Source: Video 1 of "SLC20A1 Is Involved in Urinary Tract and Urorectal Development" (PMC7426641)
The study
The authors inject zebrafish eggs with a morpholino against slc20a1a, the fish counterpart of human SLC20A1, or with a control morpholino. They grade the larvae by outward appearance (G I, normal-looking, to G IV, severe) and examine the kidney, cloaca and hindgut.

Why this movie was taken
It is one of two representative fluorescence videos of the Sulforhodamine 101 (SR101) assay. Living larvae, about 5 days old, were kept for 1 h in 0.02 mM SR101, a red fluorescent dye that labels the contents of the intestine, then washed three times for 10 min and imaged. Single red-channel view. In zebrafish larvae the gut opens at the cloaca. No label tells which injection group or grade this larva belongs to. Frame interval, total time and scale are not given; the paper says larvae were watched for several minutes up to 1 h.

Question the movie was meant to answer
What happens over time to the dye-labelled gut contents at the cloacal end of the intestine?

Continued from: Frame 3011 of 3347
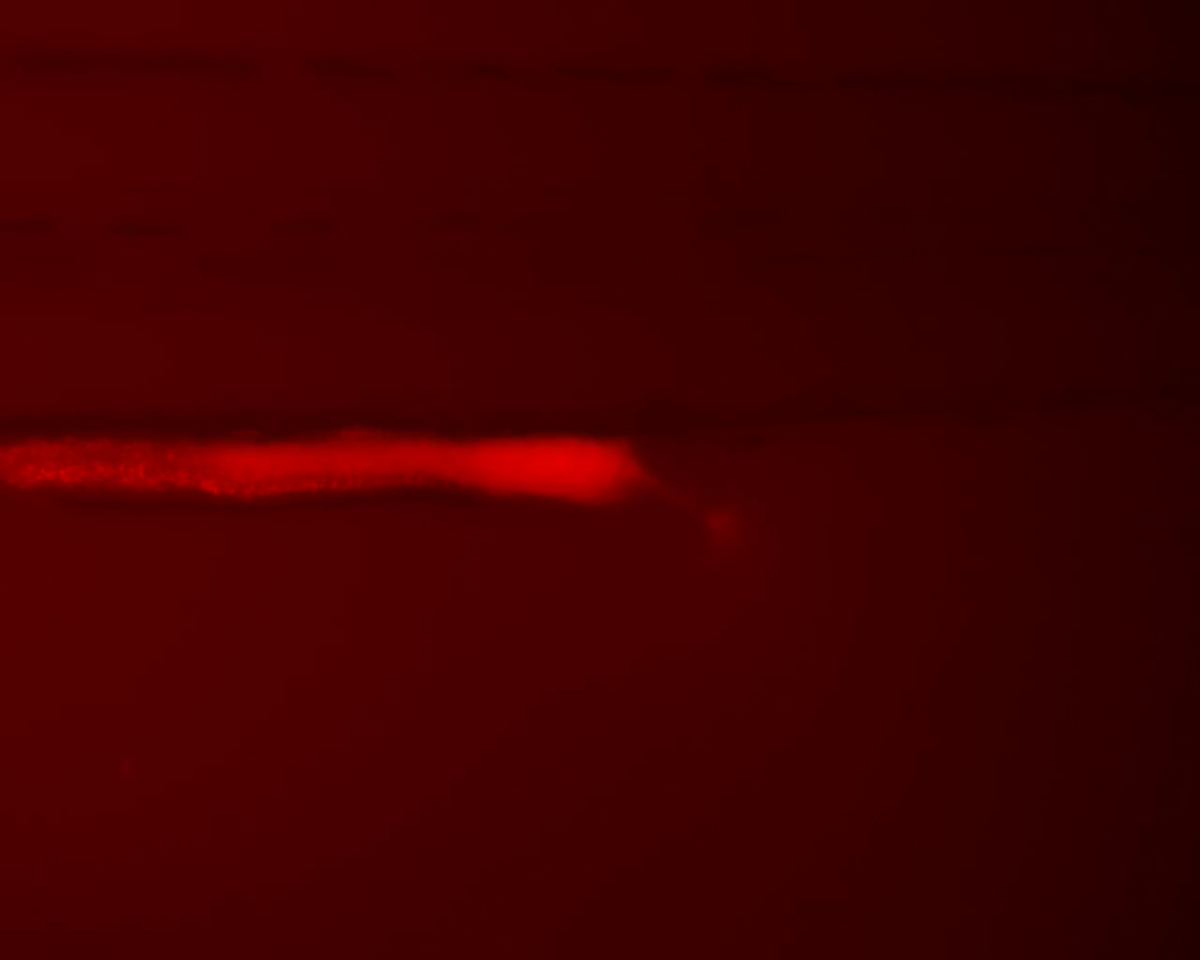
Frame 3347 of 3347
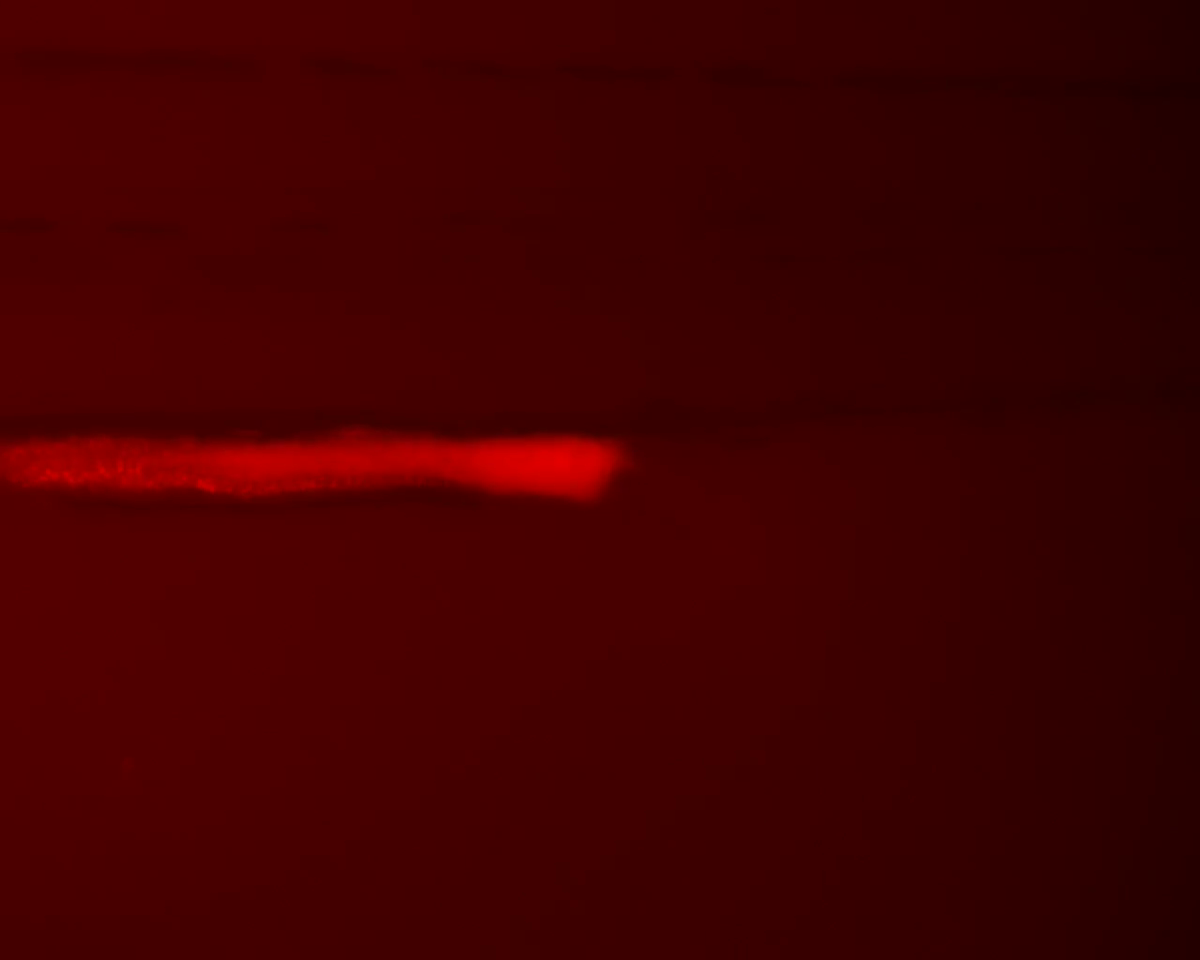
The hindgut ends its third release and closes again, then slowly tightens its terminal segment around contents it has largely kept. The strand of SR101-labelled fluid disappears within the first sixth of the interval, leaving a short point, so the canal has emptied or closed. The cloud dims and blurs to almost nothing by mid-interval, faster than the first cloud, as expected if a smaller dose dispersed in the medium.

The end of the column then draws headward gradually, its ventral shoulder more than its dorsal corner, giving an oblique end much like the one before the first release. Circular muscle around the canal's entrance is probably regaining tone. Further forward the constricted stretch widens and brightens a little without moving on, so its muscle is probably relaxing slowly and contents are seeping back in; the waist barely changes.

Over the whole movie, the outlet opened and shut three times, which argues against complete cloacal blockage. Each release was smaller than the one before. A forward constriction moved tailward in two steps, around the second release and before the third, but stalled ahead of the waist. Weak motility, a narrowed outlet and normal retention between larger expulsions all remain possible. The larva's injection group is not labelled and cannot be settled from this movie.

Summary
The larval hindgut stores its contents behind a narrow, probably contractile outlet and releases them in small doses. SR101 marks the lumen as a column. The terminal canal filled at the start without a visible release, then emptied as the terminal segment drew slowly headward past frame 477. By 897 the canal was refilling. By 1086 a thread led to a growing cloud; by 1205 the whole column had slimmed slightly, and its loss, in the end about a seventh of its signal, matched the cloud's gain. By 1478 the canal had emptied and the cloud was dispersing. Refilling by 1765 led to a second release, visible by 1898 and over by 2318. A third was under way by 3011 and had ended by 3347. The second cloud held roughly two-fifths of the first one's signal and the third about a sixteenth. The terminal bulge still kept about nine-tenths of its starting signal. The outlet muscle probably relaxes and tightens repeatedly while stored pressure supplies the flow. A constriction in the forward gut appeared around the second release and moved tailward before the third, but stalled ahead of the waist. Real time is unknown.

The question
Largely answered for this larva. Gut contents at the cloacal end are mostly retained, but three times some pass through the terminal canal and form a cloud beyond it, which then fades. Frames 1086–1205, 1898 and 3011 show the releases; 1478, 2318 and 3347 show closure and dispersal. The column's matching loss in the first release and the cloud's steady, unbounded spread strongly suggest that dye left through an open cloaca, although the body margin is not visible. Complete blockage is therefore unlikely. The study's companion movie shows the contrast: its gut ends in a swollen, dye-filled sac that the column repeatedly reaches, yet no cloud appears outside. A later review describes control larvae excreting this dye at intervals, and slc20a1a knockdown larvae with regular peristalsis but a distended hindgut and impaired cloacal opening (PMC10050536). This larva fits the excreting pattern. Neither movie names its injection group, and a mildly affected larva might look the same, so the group is a guess, and whether the outlet is slightly narrowed stays open.

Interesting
1. The canal filled four times, about 830 to 970 frames between maxima, and the first release came without a forward constriction. The outlet may have its own slow cycle of tone. Confidence is moderate with four events. Longer timed recordings, with calcium imaging of outlet muscle and enteric neurons or with neurons silenced, would test it.

2. The terminal segment drew headward between releases, slowly each time; an apparent jump just before frame 477 comes from stepwise refreshing of the recording. Longitudinal shortening or circular closure could be returning contents and helping continence. The movement is clear; its cause is uncertain. Imaging labelled smooth muscle together with the luminal dye would separate the two.

3. The forward constriction moved tailward in two steps, and the terminal bulge brightened slightly during the second, before the third release. It could be a very slow propulsive contraction that loads the outlet, or segmental mixing. Inside it, the bright granules form a looser mesh, perhaps dye in lysosome-rich enterocytes or between folds. Confidence is moderate for the movement and low for the granules. Imaging a longer stretch of gut with muscle and enterocyte markers would tell.

